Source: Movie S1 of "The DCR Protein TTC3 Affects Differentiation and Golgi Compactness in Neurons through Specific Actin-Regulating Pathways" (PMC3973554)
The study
The authors raise or lower the level of TTC3, a protein encoded in the Down Syndrome Critical Region, in primary rat hippocampal neurons, and test what this does to neuron shape, the actin cytoskeleton and the Golgi during early differentiation.

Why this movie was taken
It is the control for a companion movie of a TTC3-overexpressing neuron. Neurons from embryonic day 18.5 rats were electroporated just before plating with a plasmid expressing GFP alone. The single-panel greyscale image appears to be phase contrast, the live-imaging mode given in the methods; no fluorescence is displayed, so the GFP is not visible. Methods: 63x oil objective, 37°C, 5% CO2, recording begun about 6 h after culture preparation. The caption gives 14 h in total; the methods say 12 frames per hour, which does not match 286 frames over 14 h, so the exact frame interval is uncertain. There is no printed clock or scale bar.

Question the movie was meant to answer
How does the shape of a control neuron, including any neurites, behave over the first day in culture?

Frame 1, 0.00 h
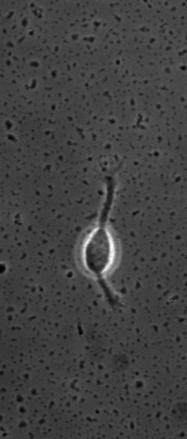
This is a single embryonic hippocampal neuron, about six hours after plating, starting to build the processes that will become its axon and dendrites. It has already passed the round stage and become bipolar: a spindle-shaped soma tapers at opposite poles into two neurites. The bright phase halo shows that the soma still stands tall on the substrate, while the neurites are thinner and lie flatter.

The longer neurite ends in a faint, flat growth cone with a fine side projection, and the shorter one splays into a few finger-like tips, probably filopodia. In cultured neurons generally, actin polymerisation pushes such tips forward, myosin contraction pulls them back, and microtubules entering from behind stabilise whatever is gained. The Golgi supplies membrane for growth. Several minor neurites usually extend and retract for hours before one elongates persistently as the axon.

Earlier work links TTC3 to RhoA signalling, which promotes actomyosin contraction and restrains neurite outgrowth. This GFP-only cell should therefore show the baseline against which excess TTC3 is judged. The two neurites differ modestly in length, but one frame cannot show whether either is growing, and the longer one cannot yet be called an axon.

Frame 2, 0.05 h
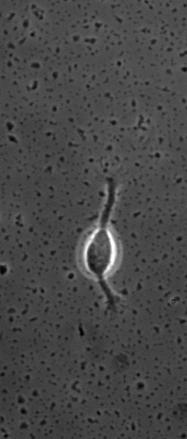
The neuron is remodelling its growth cones while its shafts and soma hold steady, which fits actin turning over at the tips within minutes while the shafts, probably held by microtubules, change much more slowly. On the shorter neurite, the splayed tip has become a clearer fork: one thin arm reaches sideways and the main tip now points more directly away from the soma. The neurite has probably kept or extended some protrusions while withdrawing others, which lets it sample the substrate and change heading without gaining much length.

The longer neurite has lost the fine side projection beyond its shaft, and its flat growth cone is harder to make out. The thin sheet has probably pulled back or flattened, although a slight focus change could also hide it. The shaft itself ends at nearly the same place relative to the soma, so this is not retraction of the neurite, and neither process is yet winning as the axon.

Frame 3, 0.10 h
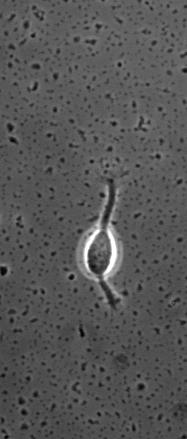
The neuron's two growth cones are changing in opposite directions, so each tip seems to set its own balance of protrusion and withdrawal. On the shorter neurite, the side arm of the fork has drawn back to a stub and the splayed tip is now more compact. Its actin bundles have probably been dismantled or pulled in by retrograde flow and myosin before microtubules could enter and stabilise a branch. The shaft keeps nearly the same length, so the neurite has dropped a trial direction without retracting.

Beyond the longer neurite, a faint flat fan and a fine side projection are visible again. Their loss in the last note was therefore brief or partly a focus effect, not lasting withdrawal of the growth cone. The shaft behind it has not advanced, so this is exploration without net growth.

The soma looks more granular and its lower pole rounder, which could reflect moving organelles and cytoplasm, but a slight focus shift would look similar.

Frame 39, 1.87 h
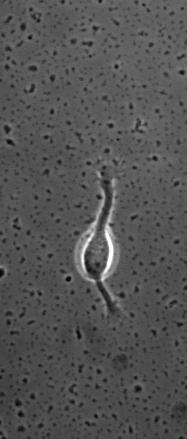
The neuron spends nearly two hours exploring with little net outgrowth. Measured against fixed debris, its soma stays put and both shafts keep almost the same length, while the growth cones keep changing shape. The longer neurite's tip opened into a broad Y around its flat fan, narrowed again, and is now blunt and wider with short arms. The shorter neurite has repeatedly splayed, switching between sideways and forward arms. Protrusion and retrograde pulling probably stay balanced, with too few microtubules held in any one arm to turn it into new shaft.

The slower change is at the base of the longer neurite, where the soma's abrupt shoulder has become a funnel with granular cytoplasm reaching into it. The cell may be widening this route for microtubules and organelles, though shifting cortical tension could produce the same taper. Darker material has mostly stayed toward the shorter neurite's pole, so organelles are probably unevenly distributed; phase contrast cannot identify the Golgi. Neither neurite is yet behaving like an axon.

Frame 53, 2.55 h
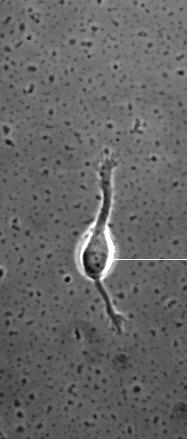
The neuron has moved from exploring to net outgrowth, and both neurites are gaining length while the soma stays anchored. The longer neurite first threw out an oblique side arm and then withdrew it. Denser shaft next filled the ground its faint fan had occupied, with short fingers now beyond it. This looks like consolidation: microtubules and organelles probably entered an actin-rich area already tested. The shorter neurite advanced more gradually, its fork moving outward as the shaft behind it lengthened and slimmed. Its forward arm now outreaches the side arm. Growth at both ends suggests that supply is still shared, so polarity remains unresolved.

In the soma, the darker region beside the shorter neurite now appears as a rounded body with discrete dark spots, probably the nucleus and nucleoli, rather than the organelle accumulation I suggested earlier. The granular cytoplasm would then lie mainly toward the longer neurite, though the Golgi remains unidentified. The straight line beside the soma is a recording artefact, not a new process.

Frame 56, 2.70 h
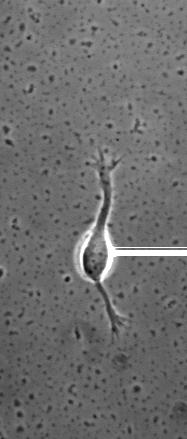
The neuron pauses its outgrowth and returns to exploration, with actin-rich tips reorganising within minutes while both shafts stay nearly the same length. On the longer neurite, the short fingers first straightened forward, then swung or regrew outward. They now form an open crown of longer, thinner arms. The dense shaft behind them has not advanced, so the neurite is probably sampling several directions with filopodia before microtubules commit to one.

The shorter neurite switched priorities twice: its forward arm shrank as the side arm fanned out, then a fine forward prong returned and now reaches slightly beyond the earlier tip. The forward lead I noted before was therefore not a settled choice.

The soma's pole on this side has crept slightly toward the shorter neurite, while the opposite base stays put. Cytoplasm or the nucleus may be shifting that way, but the movement is too small to imply migration. Neither neurite dominates.

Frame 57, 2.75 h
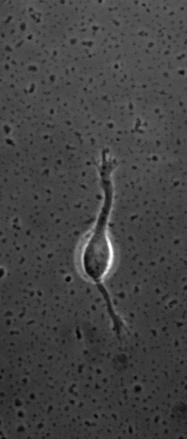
The neuron is still exploring, but both growth cones now direct their protrusions more nearly along the neurite axis. In one frame interval, the longer neurite's open crown has given way to one dense, blunt forward arm that runs up against a fixed speck of debris. The oblique arm beside it is reduced to a faint stub, and the other side arms are finer. Actin bundles have probably merged or thickened in front while lateral ones were pulled back. The new arm reaches no farther than the old crown, so this is reorientation without elongation. Its density could mark a candidate for microtubule entry, but phase contrast cannot show whether any have entered.

The shorter neurite's sideways arm has shortened or swung forward, leaving a narrower brush of fine fingers at about the same reach.

The soma and both shafts hold their shape and position. The whole image is darker, so the weaker halo and less distinct nuclear spots do not indicate flattening or nuclear change.

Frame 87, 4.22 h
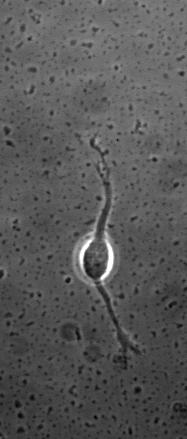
The neuron resumes net outgrowth, and the shorter neurite now gains more, lengthening by over a third against about a fifth for its rival, so the length gap narrows and neither process has won as the axon. The shorter neurite's tip kept throwing out and losing sideways arms, but the fork moved outward and uniform, dense shaft filled in behind it, gaining most midway through the interval. That pattern suggests microtubules and membrane followed the advancing growth cone while side arms remained disposable.

The longer neurite grew differently. Its broad crown collapsed to a few arms, one of which stayed rooted beside the shaft. Near 3.8 h thick shaft briefly filled the ground ahead, but it then slimmed, and the tip reached farther on a thin, kinked, knobbly strand. This reach is probably only weakly consolidated, perhaps drawn out from existing material, and could still be withdrawn.

The soma rounded up in place, replacing the funnel at the longer neurite's base with distinct shoulders, so the funnel I noted earlier was not a lasting widening. Cytoplasm may have left this base, or cortical tension may have risen; the brighter image exaggerates the stronger halo.

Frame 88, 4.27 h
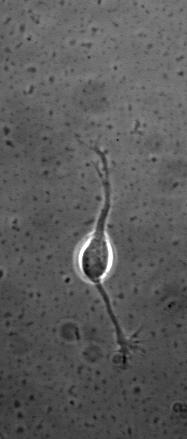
The neuron reshapes its tips and soma within one frame interval, with no net outgrowth. On the longer neurite, the knobbly strand has become a smoother, more uniform process. Its hooked end has given way to fine oblique filaments, probably filopodia, that reach about as far. The dense part stops slightly short of its earlier tip, so the strand may have pulled taut, or material from the hook may have been drawn back into it. That partly bears out my caution about the strand, although its survival suggests some consolidation.

The shorter neurite's thick side arm has been replaced by a spray of thin fingers, one angled back toward the soma, while its shaft keeps its length. Actin there has probably split into many bundles, reopening the choice of direction.

The soma tapers into the longer neurite again, so the rounded shoulders I described were temporary too. Such a quick reversal fits changing cortical tension or cytoplasm moving in and out of this base; the focus shift cannot easily explain the altered outline.

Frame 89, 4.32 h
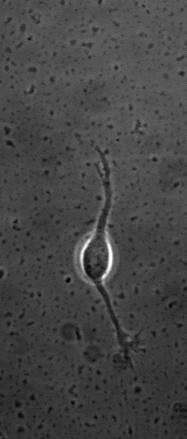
The neuron keeps both shafts at the same length while its growth cones switch styles: the shorter neurite's tip spreads and the longer one's narrows. On the shorter neurite, the spray of separate fingers now rises from a broader, triangular base that fills the angle between shaft and side arm. The outer fingers are shorter, and a fine prong now reaches farther forward than before. Branched actin has probably filled in between the bundles as a thin veil, giving a more palm-like growth cone. That could support later advance, but the shaft has not followed it.

The longer neurite has withdrawn most of its oblique filaments and ends in a slender taper, with its side fingers drawn closer to the shaft. Its dense part still reaches about as far, which further supports some consolidation of the strand.

The soma is slightly more spindle-shaped, tapering smoothly into both neurites, so the taper has persisted; the darker image explains much of the weaker halo.

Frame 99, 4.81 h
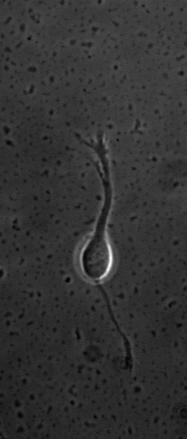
The neuron now shows its first coordinated asymmetry: the longer neurite widens and pushes its growth cone forward, while the shorter one loses volume without losing reach. The longer tip briefly drew back, then advanced beyond its old limit, ending in a broad crown of fingers and a long oblique arm, with thick shaft filled in behind.

On the shorter neurite, the palm-like spread collapsed early into a compact club, so the veil I thought might support advance was not kept. Its shaft then thinned gradually, most clearly at the soma, where the halo now nearly closes across a rounded pole. Because length barely changed, cytoplasm has probably drained toward the soma or the club; this is not simple stretching.

The teardrop-shaped soma now opens smoothly into the longer neurite. In other cultured hippocampal neurons, bulk flow of cytoplasm into one neurite precedes axon formation, so that neurite is a plausible candidate. Earlier tapers here reversed, however, so persistence is the test.

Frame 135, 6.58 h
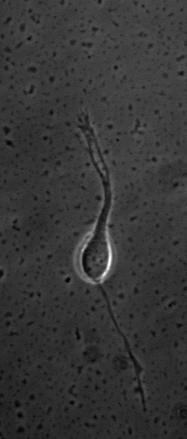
The neuron sends material to its two neurites alternately, so last time's asymmetry fails the persistence test. The shorter neurite first stayed thin as its club dispersed, and by about 5.5 h it had lost over a quarter of its length. Its shaft then thickened while the longer neurite slimmed and the soma regained shoulders at that base, and the retracted tip splayed and surged outward. In other hippocampal neurons a tip retracts while an actin wave travels toward it and extends when the wave arrives (PMC5372798), so a wave may have passed here. Later the shaft thinned again, still extending a fine, slender tip, while the longer neurite refilled and its funnel reopened. This reciprocal swelling suggests both compete for a limited pool of cytoplasm, although volume was not measured.

The shorter neurite now roughly matches or slightly exceeds its rival, but its slender tip may be weakly consolidated. The longer neurite advanced more steadily and veered toward its former oblique arm. Its outer part is now two strands around a gap, rejoining near the crown, probably because a side arm was retained alongside the shaft. Polarity remains unresolved.

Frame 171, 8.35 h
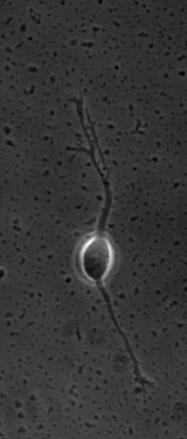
The neuron shifts the lead back to the longer neurite, as the weakly built tip of its rival fails. The shorter neurite lost its slender end within about twenty minutes, more than a third of its length, then regrew part of the distance as a thicker process and settled into repeated splaying. Its shaft thickened while the other neurite's funnel was still open, so material reeled in from the tip may have contributed. The strictly reciprocal exchange I proposed is therefore too simple.

The longer neurite advanced steadily, then its crown shrank and the tip drew back a little. One side arm has outlasted the usual minutes, persisting for over an hour at the same site while the growth cone moved past it. Microtubules may now support it as an early branch, but its end meets a speck fixed on the substrate, so simple attachment could also hold it.

Later the soma rounded into a lemon shape, its halo closing across the longer neurite's base as that proximal shaft slimmed. Cytoplasm has probably withdrawn there, or cortical tension risen. Since similar swings have reversed before, the longer neurite's lead does not yet establish polarity.

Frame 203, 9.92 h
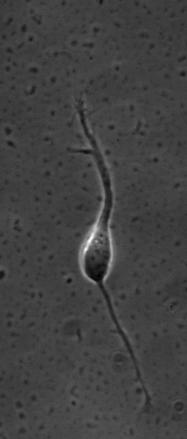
The neuron first feeds its shorter neurite, then lets both neurites surge at once, and finally swings back toward the longer one. The soma stays lemon-shaped for over an hour while the shorter shaft thickens. At 9.2 h a swelling with a side spike crosses that shaft, and within half an hour the growth cone has surged outward and bent sideways, adding about 40% to the neurite. The longer tip reaches farther on a fine extension over the same minutes, so growth at one end does not require loss at the other. Neither surge holds: the shorter neurite keeps less than half its gain, and the longer one falls back to a brush of fingers slightly short of its starting reach.

In the last quarter hour or so, the halo across the longer neurite's base opens into a funnel of granular, vesicle-rich cytoplasm. That shaft swells and its two strands become one thick process. Cytoplasm has probably surged out of the rounded soma, and a focus shift cannot account for the new outline. In other cultured neurons, travelling actin waves widen neurites and let more microtubule-based transport through (PMC4805541), but phase contrast cannot test this here.

The side arm faded and reappeared at the same site, again meeting the fixed speck, so my early-branch reading looks too strong: this is probably a recurrent protrusion site. Polarity remains unsettled.

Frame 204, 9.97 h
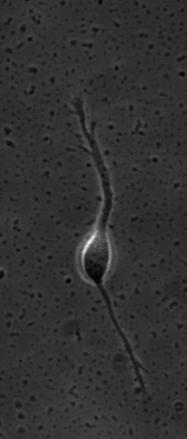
The neuron's surge into the longer neurite appears to be reaching the growth cone, while its supply end at the soma narrows again. The outer shaft is thicker and the brush of fingers has broadened into a fan-like crown, yet the tip reaches scarcely farther. Meanwhile the funnel has pinched back toward a neck and the soma is more lemon-shaped. A bolus of cytoplasm has probably moved outward, giving the tip material for actin-driven spreading before any elongation. A focus shift accounts for the wider outer halo and blurred vesicles, but not easily for the new protrusions.

Along this shaft, the single dense side arm has been replaced by finer oblique fingers, and a new short spike has appeared farther out on the opposite side. This supports a recurrent protrusion site rather than a stable branch.

The shorter neurite is carrying a swelling of its own. A small side spike on its inner shaft has given way to a fork much farther out, while the tip beyond has lost its terminal splay and drawn back. Outward movement with tip retraction ahead of it fits the actin waves described in other hippocampal neurons (PMC5372798), so both neurites may be receiving material at once.

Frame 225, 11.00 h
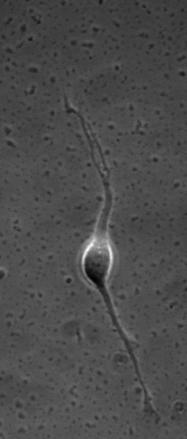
The neuron sends material outward along both neurites, but only the shorter one gains ground. The longer growth cone advanced quickly as its outer shaft thinned behind it, so elongation did follow its surge, but briefly. A swelling then formed partway out and moved toward the tip over about half an hour as the tip itself drew back. The growth cone is now small and kinked, with no net gain. The swelling began where a protrusion sprouted from the shaft and ran forward beside it, reopening the paired strands around a gap; this fits my view that the pair arises when a side process is retained alongside the shaft.

The shorter neurite advanced early. At about 10.5 h its base thickened and a swelling marked by a side spike crossed the shaft within minutes; the tip drew back as it came, then splayed into a broad growth cone and regained its reach. Its inner shaft has now thickened again as far as a new side spike, possibly the start of another.

In other hippocampal neurons, actin waves leave the soma this way, with the tip retracting as they travel and growing when they merge with the growth cone (PMC5372798). These swellings may be such waves. Polarity remains unsettled.

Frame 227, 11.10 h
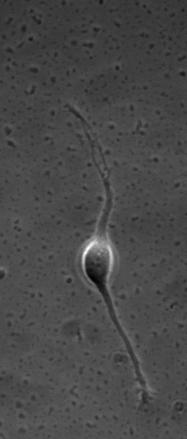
The neuron carries another swelling along its shorter neurite to the growth cone within minutes, repeating the sequence seen about half an hour earlier and strengthening the wave reading. The side spike marking its front gives way to one farther out, and the shaft thickens behind it. The bare tip meanwhile draws back, then splays into a compact, many-fingered growth cone once the thickening arrives. As in the waves described in other hippocampal neurons (PMC5372798), retraction comes before arrival. The swelling probably delivers actin and membrane that restart protrusion, but the tip remains short of its starting reach, so this is not yet net growth.

The longer neurite continues to lose ground. Its kinked tip and forward spike withdraw, leaving a smooth, slender taper, while the paired strands grow fainter. No burst has followed its own swelling, so that wave either spent itself or was never a growth-promoting one. Its base also slims slightly as the soma's shoulders round, so supply may now favour the shorter neurite, though such swings have repeatedly reversed.

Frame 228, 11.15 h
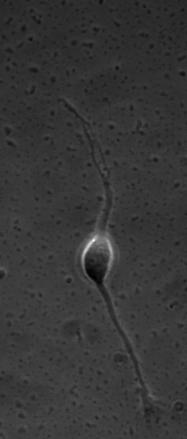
The neuron's shorter neurite now advances: the compact growth cone left by the arriving swelling has opened into a broader fan of fingers that reaches clearly farther from the soma. Protrusion following arrival is what growth-promoting waves do in other hippocampal neurons, so this strengthens the wave reading. The swelling probably brought actin and membrane to the tip, but the gain must last to count as new shaft.

At that neurite's base, the smooth taper has given way to a rounder pole with a distinct neck. The filling has therefore probably passed outward, or cortical tension has risen at the soma. The pole toward the longer neurite narrows too, so supply is not clearly switching sides; the darker image may explain the lost vesicle detail.

The longer neurite also regains a little reach on a slender tip, while one of its paired strands fades. Its steady loss of ground has paused, so calling its wave spent was premature, though this gain is too small to be a burst.

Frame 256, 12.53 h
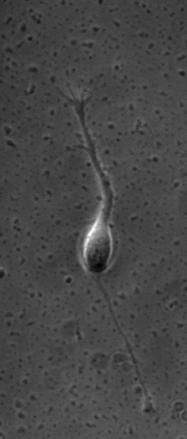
The neuron shifts its supply decisively toward the longer neurite, producing its strongest and most sustained asymmetry yet. The shorter neurite's shaft slims first, within about fifteen minutes, and later becomes thread-like; no outward swelling is visible along it after the last one. Its growth cone reaches a little farther and keeps throwing out arms for about an hour, then collapses to a compact tip somewhat short of where it began. The fan I credited to an arriving wave therefore added no lasting shaft.

The longer neurite fills meanwhile. Within about twenty minutes a thickening runs outward along it and merges the paired strands; the slender tip draws back as it comes, then broadens into a crown, the same sequence as on the other neurite. The shaft stays thick, yet its length hardly changes, so filling is not elongation. A side arm appears, disappears and returns at the same place, supporting a recurrent protrusion site.

Against fixed debris, the soma's trailing pole retreats from the thinning neurite while a funnel opens into the thick one. Tension from the longer neurite, or contraction behind, is probably drawing cytoplasm that way. The longer neurite is now the better axon candidate, but large swings have reversed before and it has not elongated.

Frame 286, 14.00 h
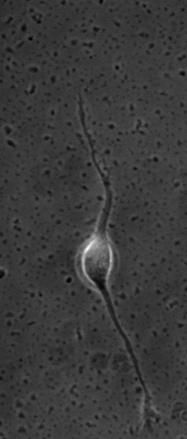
The neuron reverses its supply again, so the longer neurite fails as the axon candidate I favoured. Within about fifteen minutes the soma's retreated pole moves back and tapers into the thread-like neurite, and a swelling with side spikes runs outward along that shaft. The tip draws back as it approaches, then re-extends once it arrives. Three more swellings follow, roughly every twenty to thirty minutes, each splaying the growth cone again, and the neurite ends with a modest net gain. In other hippocampal neurons actin waves recur at similar intervals (PMC5372798), so repeated waves probably carry this supply, though phase contrast cannot show the actin itself.

The longer neurite keeps a thick shaft and an active crown for over an hour. In the last quarter hour its crown and fingers collapse, its outer shaft becomes thin and knobbly, and its tip draws back slightly. The collapse coincides with the last and largest swelling, as the soma shifts toward the other neurite and its dark end funnels into that thickened shaft. Cortical contraction or changing tension could also have redirected cytoplasm.

The recording ends with two neurites of roughly equal length, both longer than at the start. This control neuron has grown through repeated, reversible exchanges without visibly committing to an axon.

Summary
An embryonic hippocampal neuron, about six hours old at the start, kept its soma almost fixed and grew two opposite neurites by separating exploration from consolidation. Its growth cones extended and withdrew fingers within minutes, probably through actin assembly and myosin contraction. Shafts changed more slowly, probably because microtubules hold them.

For nearly 2 h it explored with little gain, then both neurites lengthened (2.55 h). From 4.81 h, thickness seemed to shift between them: the longer neurite filled as its rival thinned, the shorter one retracted and then surged by 6.58 h, and the longer one regained the lead by 8.35 h. Near 9.6 h both surged together and both fell back. From about 9.2 h, swellings repeatedly ran outward along the shorter neurite, and others along the longer one; tips usually drew back ahead of them and splayed on arrival. The strongest bias, toward the longer neurite, came by 12.53 h, during a gap in the shorter neurite's swellings. It reversed before 14.00 h as they resumed. The exchanges suggest competition for limited cytoplasm and membrane, though they were not strictly reciprocal.

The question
This control neuron remained bipolar, keeping two main neurites and adding no third. Both lengthened substantially: the initially longer one two- to threefold (depending on whether its faint growth cone is counted), and the shorter one four- to fivefold, to similar length. Growth was stepwise and reversible. The longer neurite made no net gain after 8.35 h, despite two extensions about 17% beyond that length; the shorter one ended close to its 9.58 h peak. No axon was established.

The movie answers the question partly. It shows clearly how this cell's shape changes, but one cell cannot define typical controls or TTC3's effect. In the companion TTC3 recording, one cell keeps short, splayed processes no longer than about its soma; that contrast is suggestive only. GFP is not displayed, and the uncertain frame interval makes rates and total duration provisional.

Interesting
1. Eight swellings ran outward along the shorter neurite (about 9.2, 9.9, 10.5, 11.0, 12.7, 13.1, 13.5 and 13.9 h), 20–40 min apart except for one gap of over 1.5 h. Actin waves in other hippocampal neurons recur once or twice an hour (PMC4805541), with the tip retracting before growing (PMC5372798). I am confident of the movement and moderately so that these are actin waves, although little of each gain lasted. Labelling F-actin and microtubules together and counting retained length after each arrival would test it.

2. The neurites repeatedly swapped thickness (4.81, 6.58, 12.53 and 14.00 h), sometimes with the soma outline shifting. Waves entering one neurite more often, or cortical tension moving cytoplasm, could each do this before polarity is fixed. I am confident of the thickness swings, less so of volume transfer. Imaging a volume-filling dye in 3D, with local myosin inhibition, would test it.

3. A side arm on the longer neurite disappeared and returned at the same place (6.7–9.97 h, and again by 12.53 h). Its end met a speck that sat on the substrate from the start, so attachment to debris is a strong alternative to a lasting actin-nucleating patch or future branch site. Imaging adhesion and actin markers on a clean substrate, then following cells until branching, would test it.

